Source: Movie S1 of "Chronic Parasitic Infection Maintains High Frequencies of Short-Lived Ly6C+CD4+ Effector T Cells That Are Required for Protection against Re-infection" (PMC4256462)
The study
The authors take subsets of CD4+ T cells from C57BL/6 mice with a healed but chronic Leishmania major infection, transfer them into recipient mice, challenge the recipients with L. major in the ear skin, and ask where each subset goes and what it does.

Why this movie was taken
It is a live view of the challenged skin after transfer of one subset, GFP-expressing CD4+CD44+CD62L+ cells (called central memory, TCM). A companion movie shows CD62L-negative cells. Imaging is two-photon intravital microscopy of the ear dermis after challenge with L. major-RFP. Green: GFP-expressing cells, derived from the transferred cells. Red: L. major-RFP parasites. Blue: two-photon second harmonic signal. Single panel; each frame is a 2D maximum intensity projection, Gaussian filtered. The printed clock runs from 0 to 58 min over 59 frames, about 1 min apart. Scale bar 50 µm. The day after challenge is not stated for this movie.

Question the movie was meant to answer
Are cells derived from the transferred population present in the challenged skin, and how do they behave over time?

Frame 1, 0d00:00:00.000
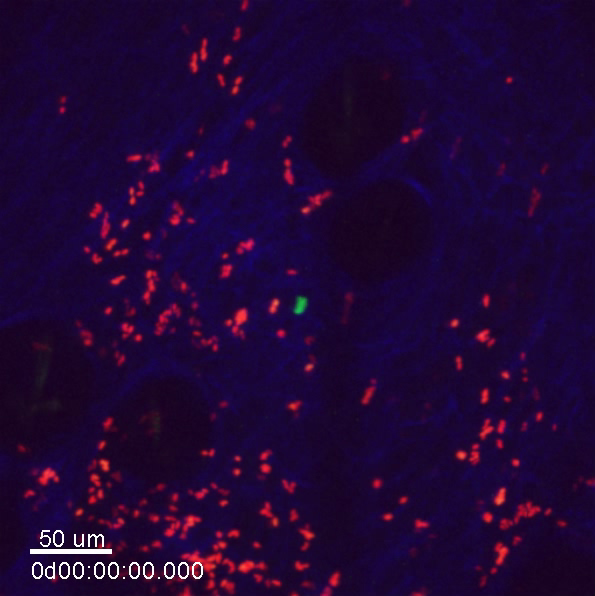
This is ear dermis in a live mouse, where Leishmania major lives inside phagocytes such as macrophages, monocytes and neutrophils. Collagen, seen by second harmonic, forms a fibrous mesh interrupted by round gaps about 60 µm wide, most likely hair follicles; the faint streaks inside some are probably hair-shaft autofluorescence. The RFP parasites sit in small groups and short rows a few micrometres per spot, scattered between follicles and dense in places, as expected if several share one unlabelled host cell, although the host membranes cannot be seen.

CD4+ T cells control this infection by recognising parasite peptide on MHC class II and releasing IFN-γ, which drives phagocytes to kill with nitric oxide. CD62L+ memory cells classically recirculate through lymph nodes, and their progeny are thought to reach skin after activation and conversion to effectors. The movie asks whether cells of this lineage are in the challenged skin, and whether they crawl or stop.

At the start, one GFP+ cell is clearly present, about 10 µm long and compact, with the nearest parasites roughly 10 µm from its edge. A transferred cell or its descendant has therefore reached infected dermis. GFP reports ancestry, not current CD62L or cytokine expression, and one frame cannot show motility or contact.

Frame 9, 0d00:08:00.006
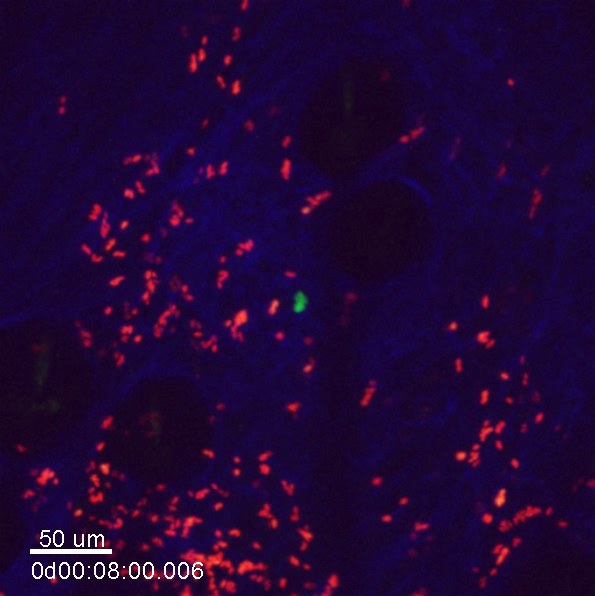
The GFP+ cell is holding its position while reshaping its surface. Over eight minutes its centre shifts by only about 2 µm, while its outline goes from a compact block to a lobed body roughly 14 µm long. T cells crawling through inflamed skin usually cover several micrometres per minute, so this one is effectively arrested. The changing outline suggests an active actin cortex probing in place rather than a dead cell.

Arrest is what T cell receptor signalling on a peptide–MHC-bearing phagocyte would produce, but confinement by collagen or adhesion without antigen would look the same. The nearest parasite pair stays about 9 µm from the cell's edge; an unlabelled host cell could span that gap, so contact is possible but unproven.

Most parasite groups keep their places, with spots in some clusters shifting or turning by a few micrometres. This fits parasites carried within largely stationary host cells that are remodelling. No parasite loss near the T cell is evident, and killing would probably take longer than this.

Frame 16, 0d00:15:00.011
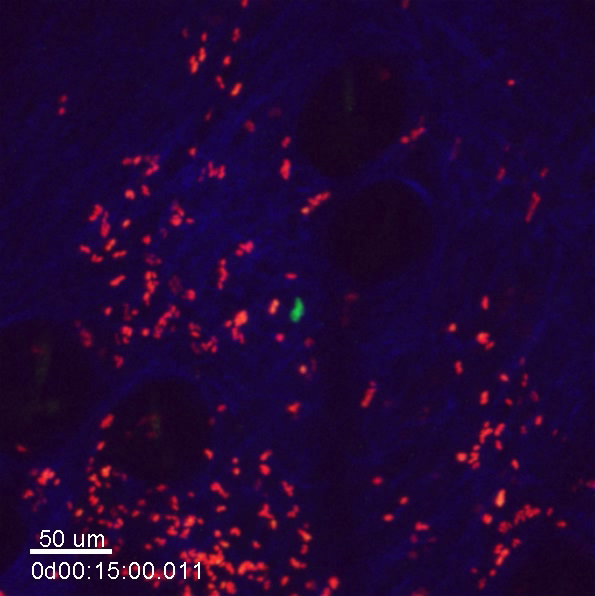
The GFP+ cell has shifted from holding still to creeping slowly. It stays in place until about 10 minutes, then slides roughly 5 µm while narrowing into an elongated body about 15 µm long. Neighbouring parasites and collagen do not shift with it, so the cell itself is moving rather than the tissue drifting. At about 1 µm per minute this is still far slower than typical T cell crawling, but "effectively arrested" in my last note now fits only the earlier minutes. The cell is probably polarising its actin cortex while partly tethered. A weakening contact, a shift along one host cell, or squeezing through tight matrix would all look like this.

The nearest parasite pair now lies about 7 µm from its edge, still without demonstrable contact or visible loss.

Elsewhere, a few parasites regroup, and one group beside the follicle near the dense patch appears to shift roughly 10 µm, probably carried by a moving host cell. Most groups stay put.

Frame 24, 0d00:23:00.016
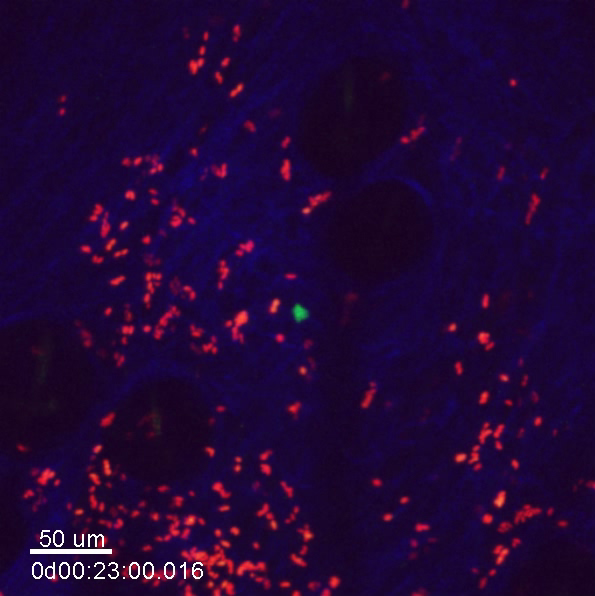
The GFP+ cell completes its crawling step and only then halts. From 15 to 18 minutes its rear moves up by about 2.5 µm while its front holds, so the 15 µm elongated body shortens to about 11–12 µm by the tail catching up. The front then pushes out again, and by 21 minutes the centre has gone a further 3 µm away from the central follicles, about 8 µm in all since 10 minutes. Around 22 minutes the front recoils by roughly 2 µm and the cell settles into a compact, blunt-cornered shape.

Front extension followed by rear retraction suggests that actin polarity lasted through the creep and was lost only at the recoil. Such creep-and-stop behaviour would suit a T cell held near an antigen-presenting phagocyte, whose membrane is unlabelled here, but a matrix pocket or integrin adhesion without antigen remains equally possible. The nearest parasite pair is still about 8 µm from its edge and undiminished.

Parasites beside the lower follicle rearrange by a few micrometres, probably within remodelling host cells; elsewhere the groups largely persist, with no evident clearance.

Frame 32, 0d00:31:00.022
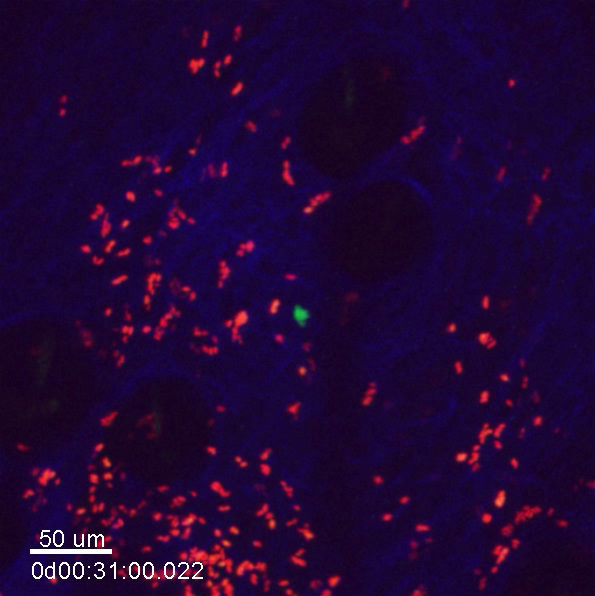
The GFP+ cell is back in the arrested state, and half an hour of staying within about 10 µm makes a passing visit unlikely. Over these eight minutes its centre shifts only about 2 µm. It stretches modestly around 26–27 minutes, then settles into a lobed, irregular body without the displacement that accompanied its earlier elongation. Its actin cortex is probably still pushing out protrusions that fail to gain traction or become a stable leading edge. Prolonged retention favours a sustained hold over chance pausing, but does not separate antigen recognition on an unlabelled phagocyte from integrin or matrix trapping.

The nearest parasite pair remains about 8 µm away and undiminished, so neither direct contact nor killing is shown.

Farther off, in the scattered parasites between follicles, one spot separates from its cluster by several micrometres and a neighbouring group spreads apart. Nearby parasites hold position, so this is local, probably host cells changing shape or shifting their parasite-containing vacuoles.

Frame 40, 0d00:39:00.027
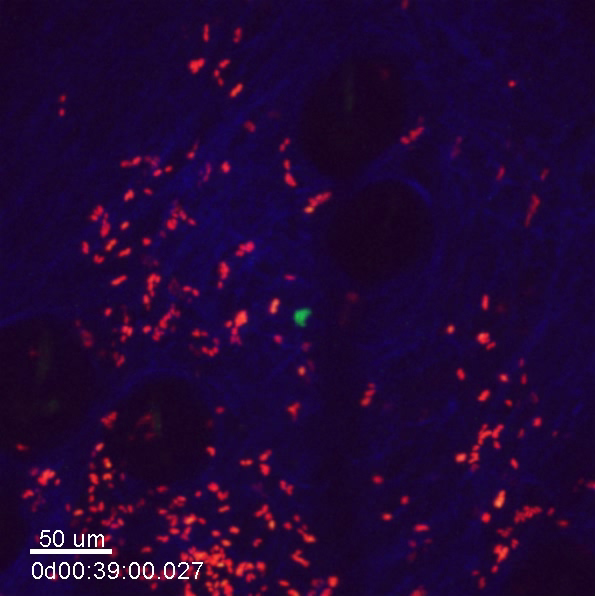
The GFP+ cell remains arrested, now for almost 40 minutes within the same small patch of dermis, and its hold appears firm. Its centre shifts only about 1 µm over these eight minutes. Around 35–36 minutes it extends modestly along one axis, then retracts by 38 minutes into a compact, notched body about 11 µm across. This repeats the earlier pattern of protrusion without travel: the actin cortex is probably still active, but no lasting front–rear polarity forms. A stop this long would suit antigen-driven retention, yet adhesion or matrix confinement could still explain it.

The nearest parasite pair stays about 9 µm away and shows no obvious loss, so neither contact nor killing is evident.

Beside the lower follicle, a parasite pair turns and moves about 4 µm toward a neighbouring group by roughly 35 minutes, then largely stays there. Adjacent parasites do not follow, so an unlabelled host cell is probably moving or rearranging its vacuoles. Parasite groups otherwise largely persist.

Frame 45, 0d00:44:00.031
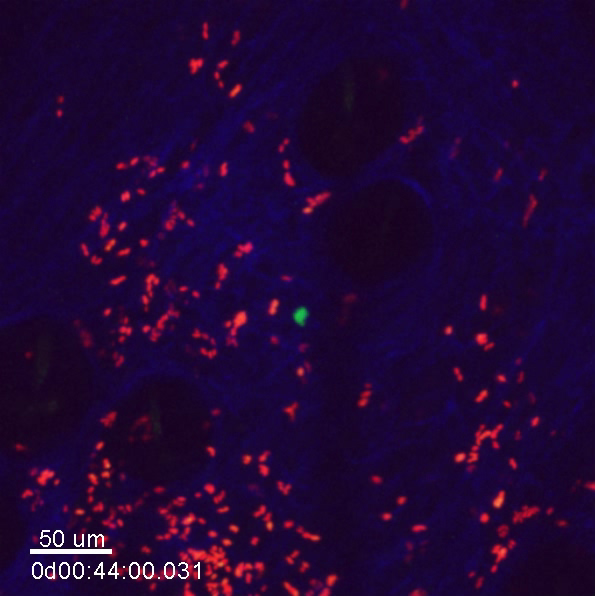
The GFP+ cell stays arrested through 44 minutes and becomes less irregular. Its centre moves no more than about 1 µm, no more than the surrounding tissue. After a brief ragged, slightly stretched stage around 41 minutes, the notch in its outline fills in and it settles into a smoother, compact body about 12 µm long. Its actin cortex is probably making smaller protrusions for now, with no leading edge forming. Rounding up is common in T cells stopped on an antigen-presenting cell, but a cell resting in a matrix pocket would look the same, so the cause of retention remains open.

The nearest parasite pair is still about 9 µm away and undiminished, with no sign of killing.

Among the scattered parasites above the T cell's level, one spot shifts several micrometres while most neighbours hold still, probably carried by an unlabelled host cell that is moving or rearranging its vacuoles. A dimming parasite nearby may simply have left the imaged depth, so it is not evidence of clearance.

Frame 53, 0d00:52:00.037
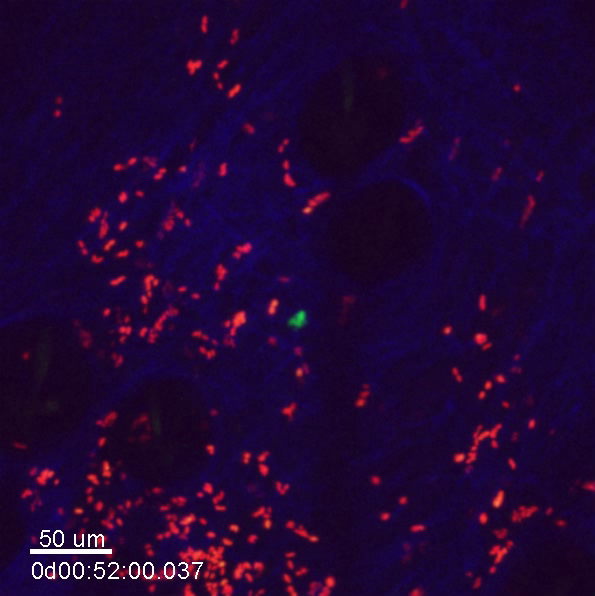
The GFP+ cell breaks out of its hold and takes a second short step. The compact shape at 44 minutes was therefore a brief lull, not a lasting rounding-up. From about 47 minutes it tapers, by 49 minutes it has a distinct lobe on the side facing the neighbouring parasites, and by 50 minutes its centre has advanced nearly 4 µm, with its rear moving up as well. The lobe is longest at 51 minutes, when the cell is about 15 µm long, then partly retracts by 52 minutes as the centre slips back about 2 µm. About 2–3 µm of the advance is kept.

Actin is probably pushing out a pseudopod that gains enough traction to pull the body, against something that draws it part of the way back. That could be a cell probing around an unlabelled host cell while still tethered, or one working through tight matrix. The move again leads away from the central follicles, as the first creep did.

The lobe ends roughly 9 µm short of the nearest visible parasites, and the closest pair is undiminished, so neither contact nor killing is shown.

Across the field from the T cell, a tight parasite doublet separates to about 8 µm between centres. Its neighbours stay put, so vacuoles or host cells probably moved apart; it is not evidence of parasite division.

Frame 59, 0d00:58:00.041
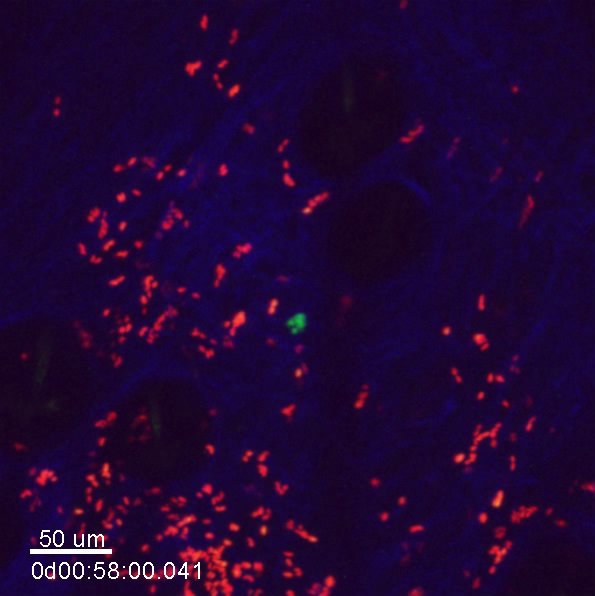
The GFP+ cell ends the hour still creeping in small steps, now farther from its starting place than at almost any earlier time. From 52 to 58 minutes its centre moves about 2 µm in the same direction as the step before it, so the ground gained around 50 minutes is kept and extended. It broadens around 56 minutes, puts out a further lobe at 57, reaching about 16 µm, and finishes as a broad, lobed body about 14 µm long. Its average speed over the hour, about 0.7 µm per minute, is still below the 2 µm per minute used elsewhere to define arrested T cells in skin (PMC5705559), so this is a loosely held cell inching along rather than a free crawler.

A descendant of the transferred cells thus reached infected dermis and stayed near parasites, as a locally engaged effector might. Antigen recognition on an unlabelled phagocyte remains unproven against adhesion or matrix trapping, and one cell cannot represent the population. The bright parasite pair beside it is undiminished. Two single parasites flanking the cell have faded, one to under half its starting signal, but both also slid several micrometres and may be leaving the imaged depth. Killing is therefore not shown, and cytokine action would be invisible here.

Across the field, one parasite shifts about 4 µm to lie beside another while its neighbours stay put, probably through host-cell or vacuole movement.

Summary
*Leishmania major* persists inside dermal phagocytes. CD4+ effectors that recognise parasite peptide on MHC class II can stop beside these cells and activate killing through IFN-γ. Here the host cells are unlabelled, and one GFP+ cell lies among RFP+ parasites at the margin of their dense groups.

The cell holds its place until about 10 min, then creeps roughly 8 µm by 21 min, first elongating and then drawing up its rear. It recoils slightly at 22 min and is almost held until 47 min, gaining only about 2–3 µm while protruding and retracting. A second step of nearly 4 µm follows at 47–50 min, partly lost by 52 min and then extended by about 2 µm to 58 min. After 10 min the steps lead the same way, away from the central follicles, and it ends about 10 µm from its start while the collagen shifts only about 1 µm. Its average speed, about 0.7 µm per minute, still counts as arrest by the 2 µm per minute limit used in inflamed skin (PMC5705559). This suggests a live cell with intermittent front–rear polarity, probably working against a local hold.

Most parasite groups persist, with local rearrangements of a few micrometres, probably within moving or reshaping host cells. Total parasite signal ends where it began. Two single parasites near the T cell fade late in the hour while sliding several micrometres, so they may have left the imaged depth; clearance is not evident.

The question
The movie answers this partly. If GFP marks only the transferred lineage, a descendant of those cells is clearly present in infected skin: the same compact cell can be followed from 0 to 58 min. Its behaviour is also clear. It creeps in short steps (10–21 and 47–57 min), is nearly stationary between them, and keeps changing shape (23, 31, 44, 51 and 58 min).

One cell in one field cannot show how many arrived or what is typical. The companion movie after transfer of CD62L-negative cells shows about 20 GFP+ cells in a field of similar size, some staying put and one travelling nearly 40 µm, so real migration is detectable by this imaging. One field of each cannot compare the subsets. The frames do not show when this cell entered, whether it still expresses CD62L, or whether it makes IFN-γ. The nearest parasites stay several micrometres away, so contact, antigen recognition and killing are not established. That distance does not exclude help, since IFN-γ can act on infected macrophages up to about 80 µm from the T cell (PMC8172142).

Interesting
1. The GFP+ cell advances by short steps with partial recoil, all in one direction after 10 min, most clearly at 10–22 and 47–52 min. This could be a tethered cell probing a phagocyte or slow passage through tight matrix. Slow movement alone does not decide: around healed *L. major* lesions, parasite-specific and control Th1 cells both slow down (PMC10730873). I am confident of the behaviour, not the cause. Label MHC class II+ cells, image a calcium reporter in the T cells, and block MHC class II or integrins.

2. Several parasites lie in short rows, and one about 20 µm long beside the central follicles nearly keeps its shape throughout. It may occupy an elongated resident phagocyte, whereas shifting groups may sit in more motile cells. The row is clear; the host identity is a guess. Image macrophage and monocyte reporters with a membrane label.

3. The GFP+ cell remains in a sparsely parasitised area while dense groups nearby have no visible GFP+ cell. Entry site, local antigen presentation or chance could explain this. Confidence is low with one cell. Map many cells against vessels, phagocytes and parasite density, with non-specific T cells as controls.

